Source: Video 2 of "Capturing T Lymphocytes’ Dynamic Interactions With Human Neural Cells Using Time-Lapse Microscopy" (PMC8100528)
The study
The authors set up a co-culture of activated human CD8+ T cells with primary human astrocytes or neurons, and film and track how the T cells move on them.

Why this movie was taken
It is a control for the imaging set-up, made without added T cells. It shows primary human neurons isolated from fetal brain (17-21 weeks) by depleting MHC class I-expressing cells and red blood cells, and grown on a poly-D-lysine-coated dish. The dish sat in the microscope chamber at 37°C, 5% CO2. Single bright-field panel in grey; no fluorescent marker is shown. One picture per hour for 24 h; clock at top left (00:00 to 24:00, hours), with each picture repeated over several file frames. Scale bar 20 µm. The supplementary legend says "astrocytes", but the main text and Fig. 1B, which it cites, say neurons; the latter is taken as correct. No cytokine treatment is mentioned.

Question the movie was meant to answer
What happens to the shape and condition of the cells during 24 h in the microscope chamber?

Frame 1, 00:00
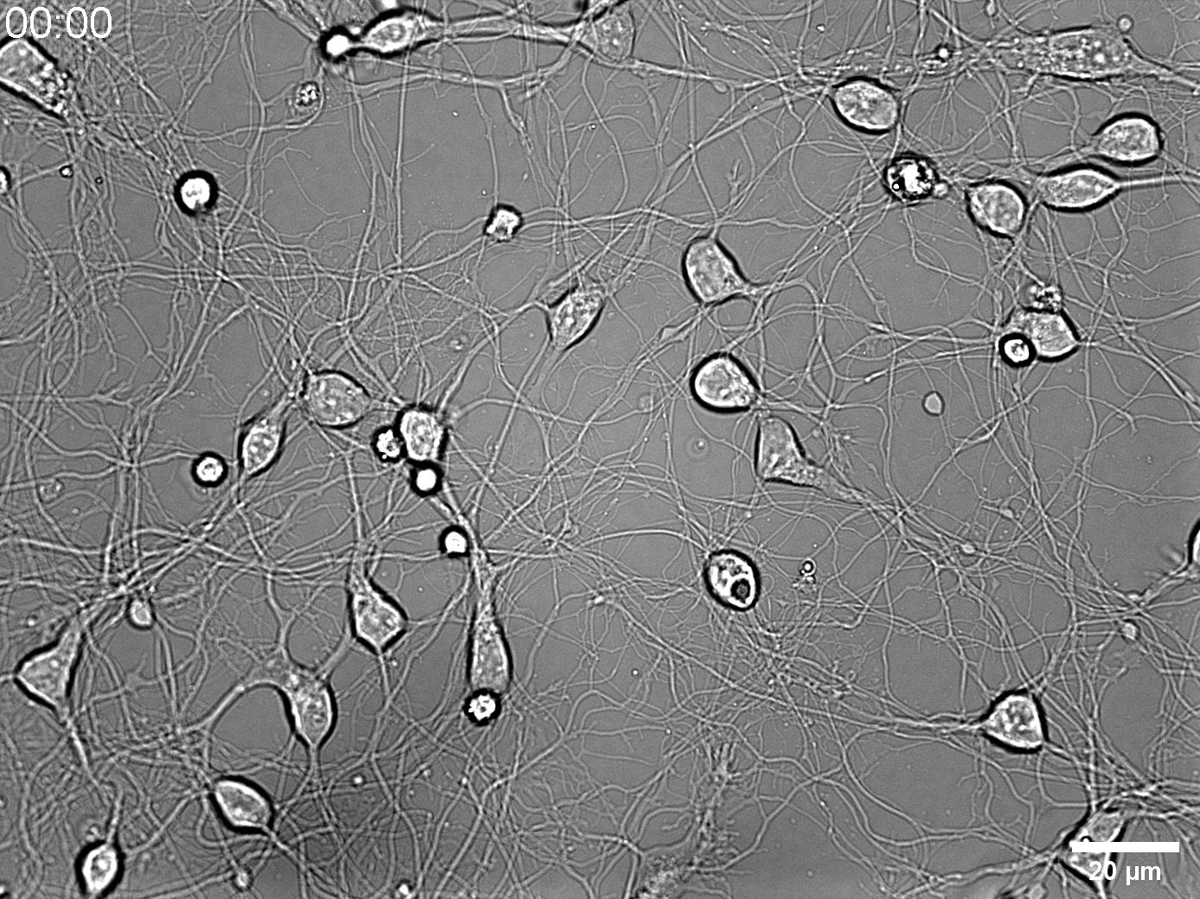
These are human fetal neurons, cultured without added T cells. Healthy mature neurons carry little MHC class I, although developing neurons can express it (PMC6029374), so removing MHC class I-positive cells should enrich for the neurons that express least. The positively charged poly-D-lysine gives their membranes something to grip. Each cell body makes most of the protein and membrane for its neurites, which microtubules support and motor proteins supply. Maintaining them takes ATP and ion pumping, so stressed neurons typically swell, shrink or develop beaded, fragmented neurites. The experiment asks whether 24 h in the chamber causes such damage by itself, before any harm can be blamed on T cells.

At the start most neurons look intact. Their oval, teardrop or multipolar somata, roughly 10–15 µm across, have smooth outlines and taper into long, largely continuous neurites that cross and bundle into a dense mesh. Synapses and electrical activity cannot be judged in bright field.

The culture already contains some casualties: small, highly refractile spheres lie beside or on somata, probably shrunken dead cells or their remnants, although without a viability marker this is a guess. One rounded cell near the centre holds a large vacuole-like inclusion and may be stressed. A few flatter, granular cells could be spread neurons or residual glia.

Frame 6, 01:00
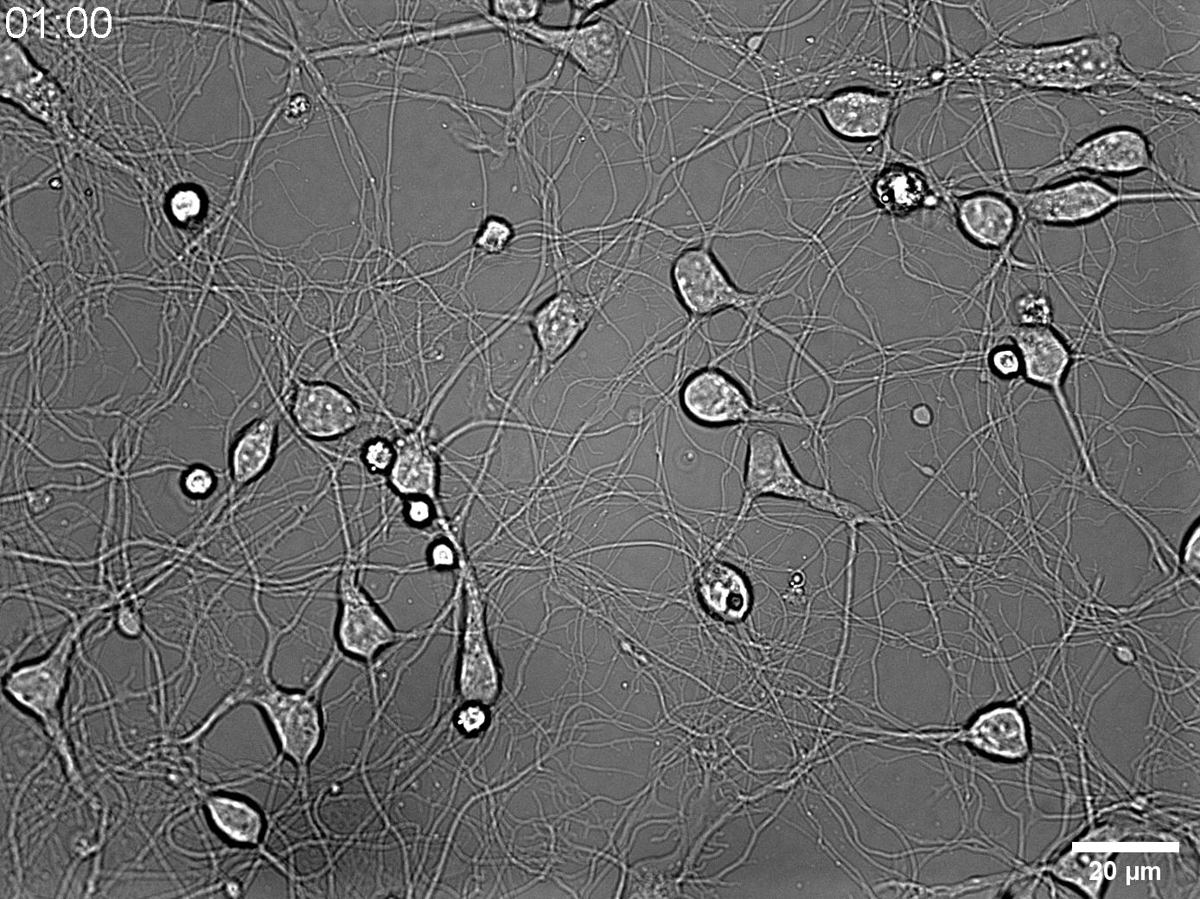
The neurons are remodelling and shifting position more than deteriorating, and some already move fast. At the lower left, the oval neuron beneath the left-edge neuron left the field within the hour, so it moved at least about 9 µm beyond the field's own 3 µm shift. Along the top, a soma has left its earlier place on a neurite bundle. It may be the one now at the frame edge, some 20 µm away, but one picture per hour cannot confirm its identity. In the central-left cluster one soma moved about 4 µm toward the long tapered neuron below it, carrying a refractile sphere along, and its compact outline became broader and flatter. This probably reflects actomyosin and microtubule motors pulling the soma along its adhesions and neurites; a focus change could exaggerate the flattening.

Near the right side, the neuron flanked by two debris-like bodies now shows a thick process tens of micrometres long. Membrane and cytoskeleton may have been added to an existing thin neurite, though rapid outgrowth is also possible.

Most neurites remain continuous, without widespread beading. The vacuolated cell has not lysed, and most refractile spheres persist, so there is no sign of general chamber damage yet.

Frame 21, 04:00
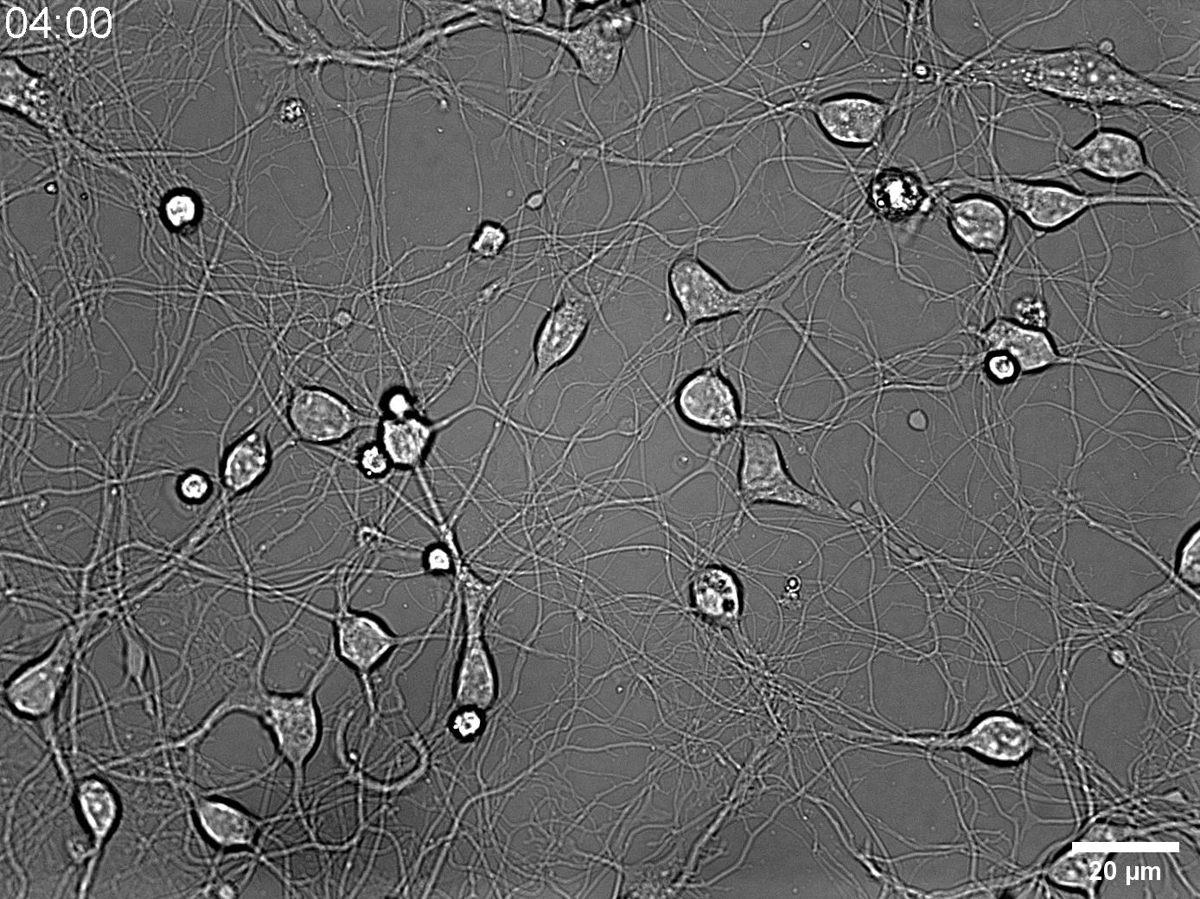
The neurons are still migrating and rewiring, with no field-wide breakdown. A teardrop-shaped soma came into the lower left between 03:00 and 04:00, lying along processes beneath the left-edge neuron, where a similar neuron had lain before leaving in the first hour; it is probably the same cell returning. Its front must have advanced more than 20 µm within that hour. Migrating neurons elsewhere advance in such bursts as motors pull the nucleus forward, but its approach was not recorded.

In the central-left cluster, the soma reversed its earlier shift, became compact again and stayed tethered to the tapered neuron below. One attached sphere travelled around its side from its lower edge to its top while another barely moved, so whole-cell rotation is unlikely; local membrane movement or neurite pulling could have carried it.

Neurites are being lost as well as gained. The thick process of the debris-flanked neuron has disappeared, so it was transient. A cable along the top, continuous until 03:00, became wavy and ends in a splayed tip at 04:00. A thick looped process appeared near the lower somata, perhaps a detached neurite recoiling. The vacuolated cell remains intact; its large dark inclusion roughly halved in area, possibly by emptying or fragmenting.

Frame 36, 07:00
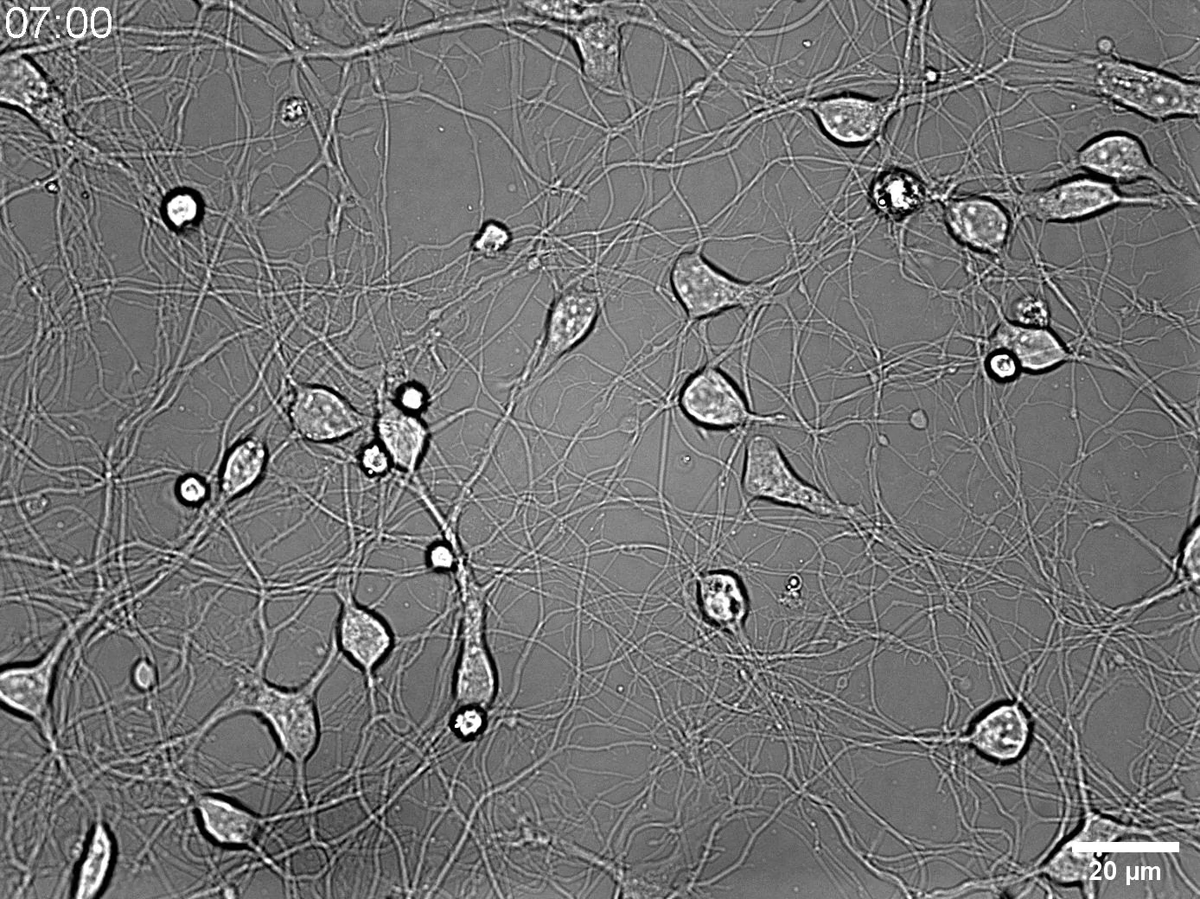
The neurons keep extending and withdrawing neurites and migrating in bursts, which requires working motors and ATP, so 7 h in the chamber has not shut them down. The clearest growth cone belongs to the neuron at the right edge: its process ran far into the field at 05:00, ended near the soma in a broad fan of fine projections at 06:00, and remained short at 07:00, so a long neurite can be drawn in within an hour. Along the top, the upper soma's thick process ended at 05:00 in a splayed tip; by 07:00 a continuous cable again runs from that soma to the edge of the field, as it had until 03:00. Re-extension or rejoining of existing neurites would explain this. A similar splayed tip above the left-edge neuron had left its position by 06:00, whether by advance or retraction.

The returned lower-left neuron paused until 06:00, then moved about 10 µm toward the field edge within an hour and became spindle-shaped. The large granular cell at upper right also shifted mostly in that hour, by about 10 µm.

The thick looped process was gone by 05:00, so it was transient, with its fate unclear. The vacuolated cell remains unlysed, and neurite beading is not widespread.

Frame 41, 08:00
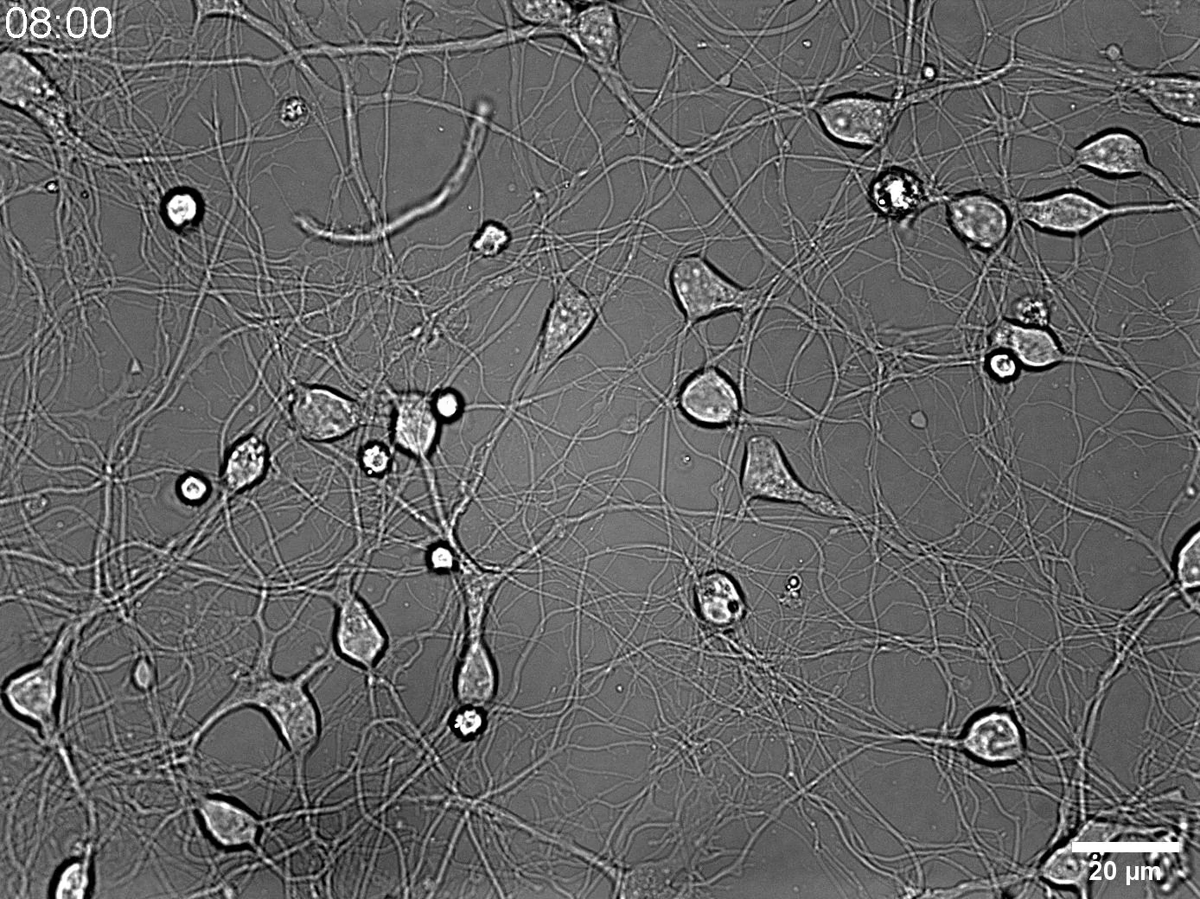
The neurons keep redistributing cytoplasm and neurites, with no sign of collapse. The tapered neuron, whose neck had been filled at 07:00, drew its soma into a compact teardrop, leaving a narrow neck and a swelling where its process branches, a form it also took at 05:00–06:00. Migrating cortical neurons form such a swelling before the nucleus elongates and moves into it (PMC5532600), but this soma has barely advanced. Above it, the clustered soma shifted about 3 µm, still tethered, while its upper sphere travelled about 7 µm around its side.

The spindle-shaped neuron moved on toward the field edge by several micrometres, while the left-edge neuron above it shifted only about 1 µm. The right-edge neuron again holds a long process into the field, and a thick cable now links its soma with the cells below, probably through neurites bundling or being pulled together.

A blunt, curved rod about 45 µm long appeared among the upper-left neurites without a visible soma. It may be a detached process or drifting debris, and debris could also explain the earlier loop. The vacuolated cell remains intact, and most neurites are continuous.

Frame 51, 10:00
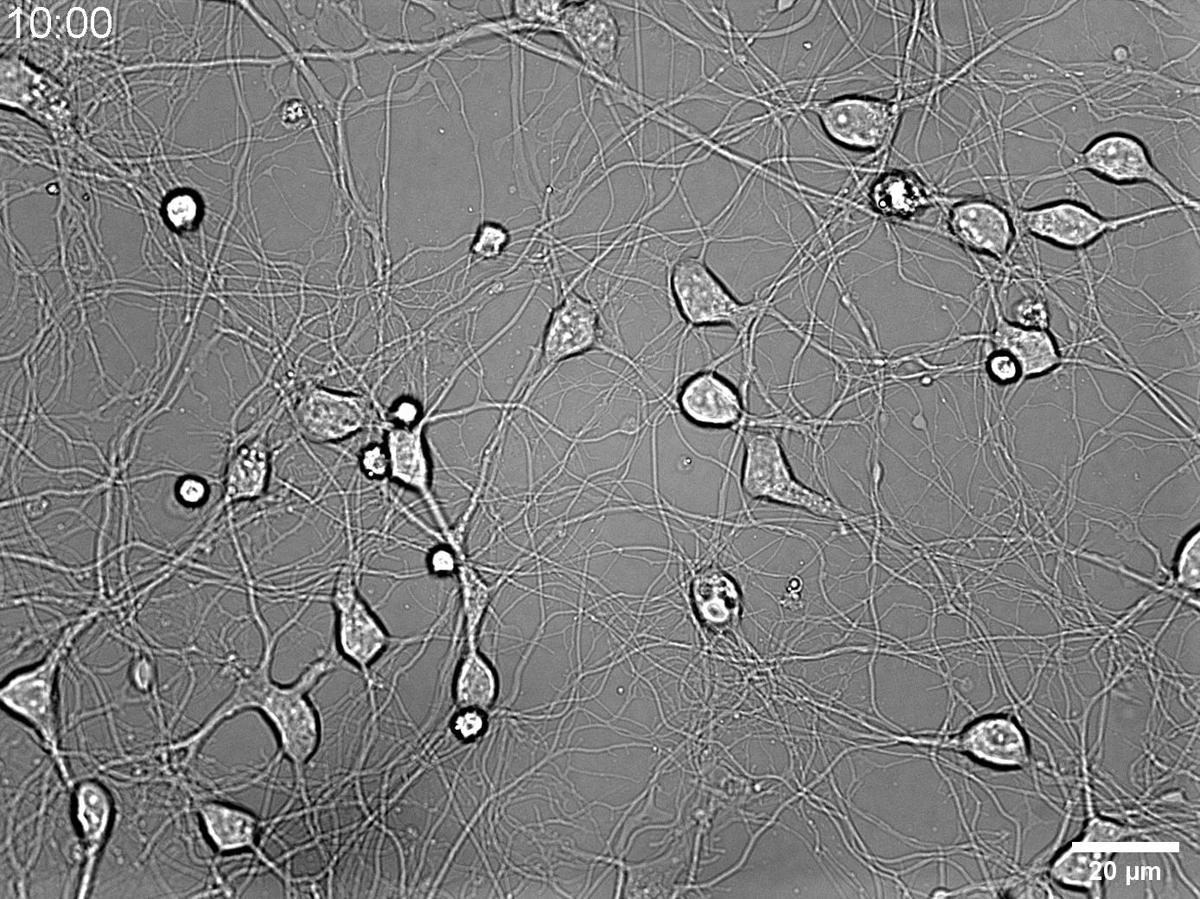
The neurons are still moving their somata along neurites in bursts, and they can reverse. The spindle-shaped lower-left neuron, last seen leaving the field, came back about 12 µm toward the left-edge neuron by 09:00, then stayed put to 10:00. Motors probably pull the nucleus along whichever process currently bears more tension. The large granular cell at upper right left the field within that same first hour, after moving the same way since the start.

In the central-left cluster, the soma slid about 5 µm toward the tapered neuron and elongated, while its upper sphere moved about 8 µm, mainly after 09:00. The tapered neuron's swelling slimmed without the soma advancing, so this was not a completed migration step.

Neurites are also re-routing: a cable descending from the granular neuron at the top now runs straighter toward the dark refractile body, and the thick right-hand cable has loosened, perhaps as tension and adhesion changed. The right-edge neuron's long process frayed at its tip by 09:00 and is a short stub at 10:00, another withdrawal.

The curved rod vanished by 09:00, favouring drifting debris. The vacuolated cell's inclusions look rearranged but it has not lysed, and there is still no widespread beading.

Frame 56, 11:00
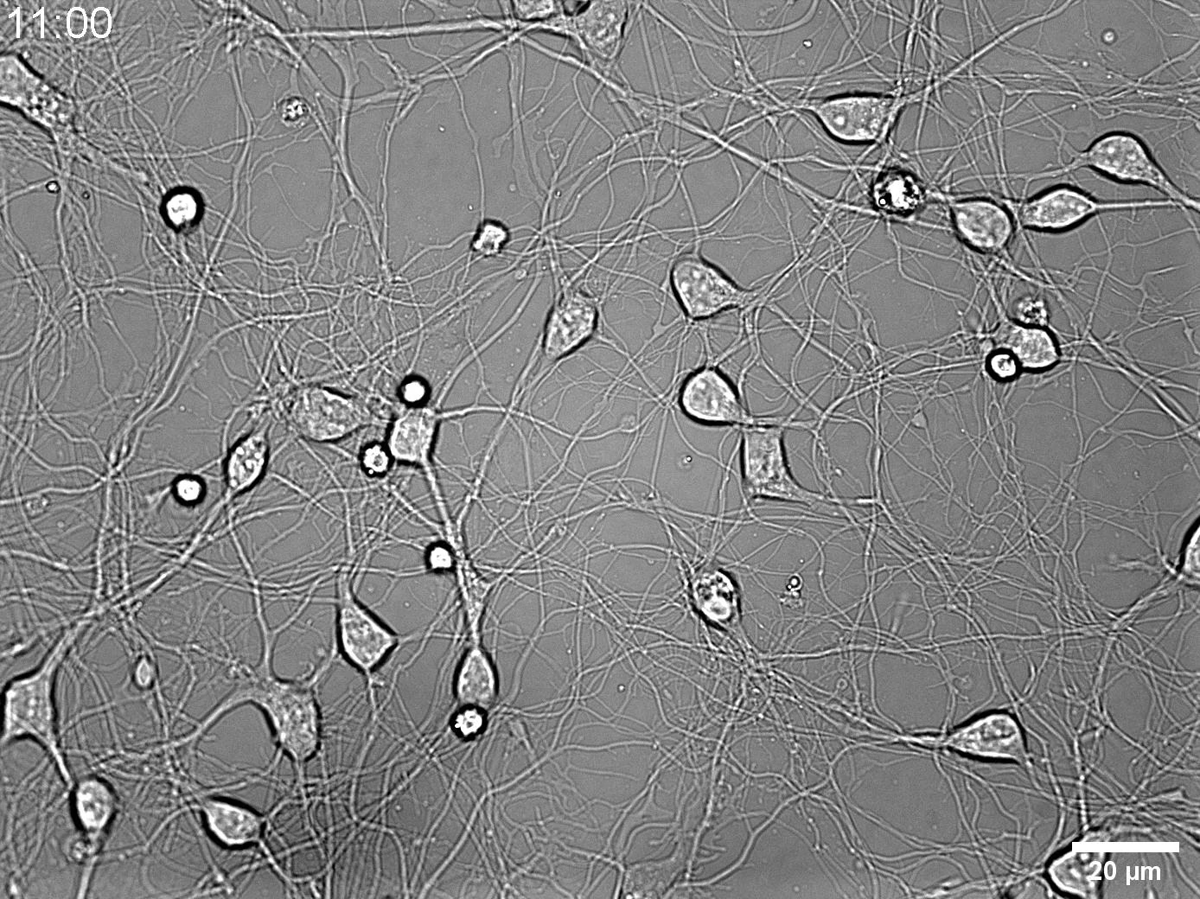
Tension in the neurite network appears to be reshaping the neurons, because somata and the processes attached to them changed together. In the upper-right group, the lens-shaped neuron shifted about 3 µm and its bent process became a straight line. The neuron below the central pair squared off as its broad, granular process narrowed and swung to meet a neighbouring neurite. Actomyosin contraction, or pulling by attached neurites, would probably produce such straightening; bright field cannot measure the force.

The central-left soma reversed again, moving about 4 µm away from the tapered neuron and becoming more angular. Its upper sphere moved with it while the lower one stayed, so the upper one rides with the soma; because it has also travelled around the soma's side in earlier hours, that attachment can move along the surface. The lower-left spindle-shaped neuron shortened into a rounder soma but kept its processes, so this does not by itself indicate death.

The vacuolated cell has not lysed, and neurites remain largely continuous after 11 h.

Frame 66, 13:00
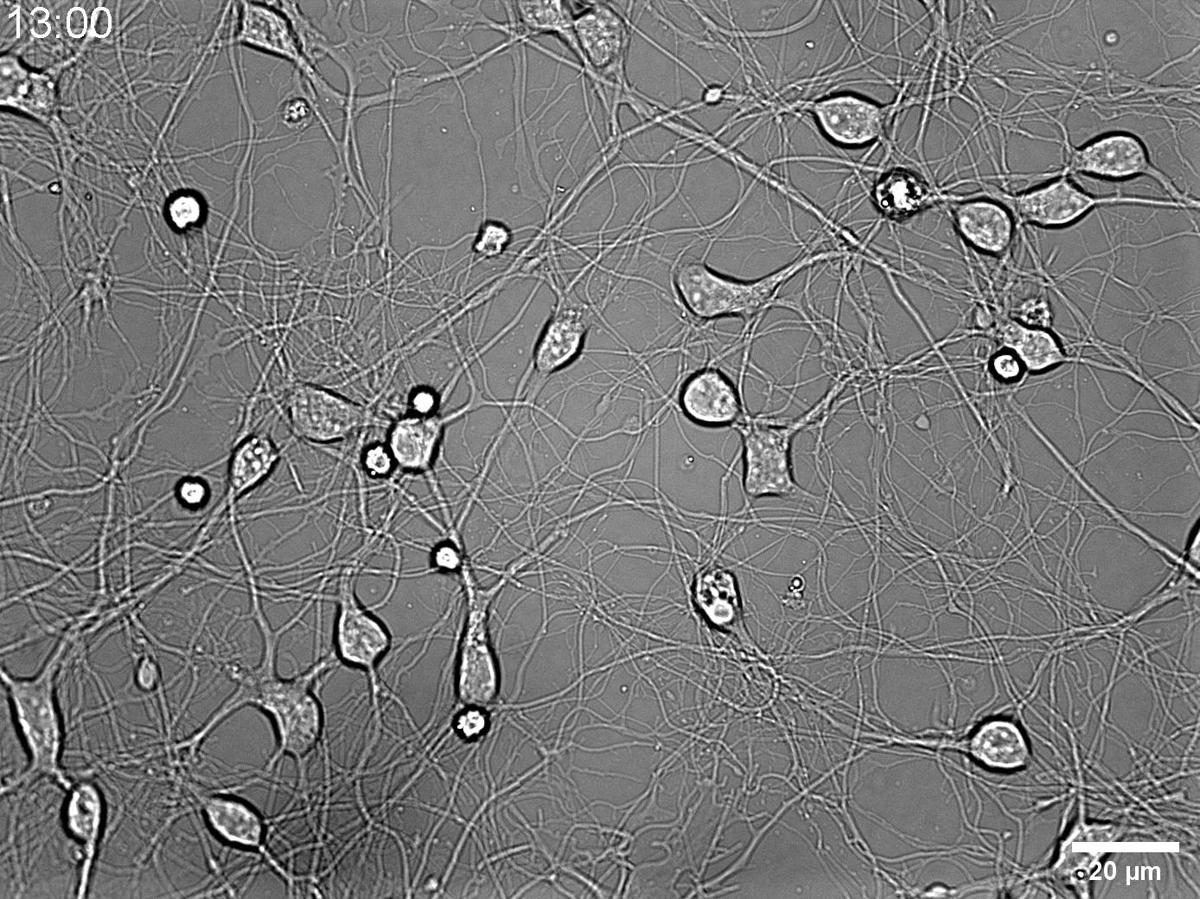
The neurons are extending processes and stretching their somata along them, so growth and transport machinery still works after 13 h. The right-edge neuron, without a long process at 11:00, holds a thick, straight one at least 35 µm long by 12:00 and has swung it upward by 13:00. Extension by 35 µm in an hour is possible, though tightening of a neurite already out there could contribute. The upper cell of the central pair widened its right-hand process by 12:00, then drew out into a thick, curved extension joining the neighbouring bundle. This probably reflects cytoplasm entering a leading process, although its soma has barely advanced.

After 12:00 the tapered neuron filled its narrow neck, merging soma and swelling, yet its rear stayed beside the attached sphere. This is cytoplasmic redistribution rather than a completed step. Its thick link to the clustered soma split into thinner strands, perhaps as bundled neurites separated.

A new soma entered at upper left by 13:00. The cable descending from the top now continues past the dark refractile body into a splayed, growth-cone-like tip, so the two may be one process more than 100 µm long.

The lower-left neuron became spindle-shaped again, so its rounding was reversible. The vacuolated cell shows several distinct inclusions but remains unlysed, without widespread neurite beading.

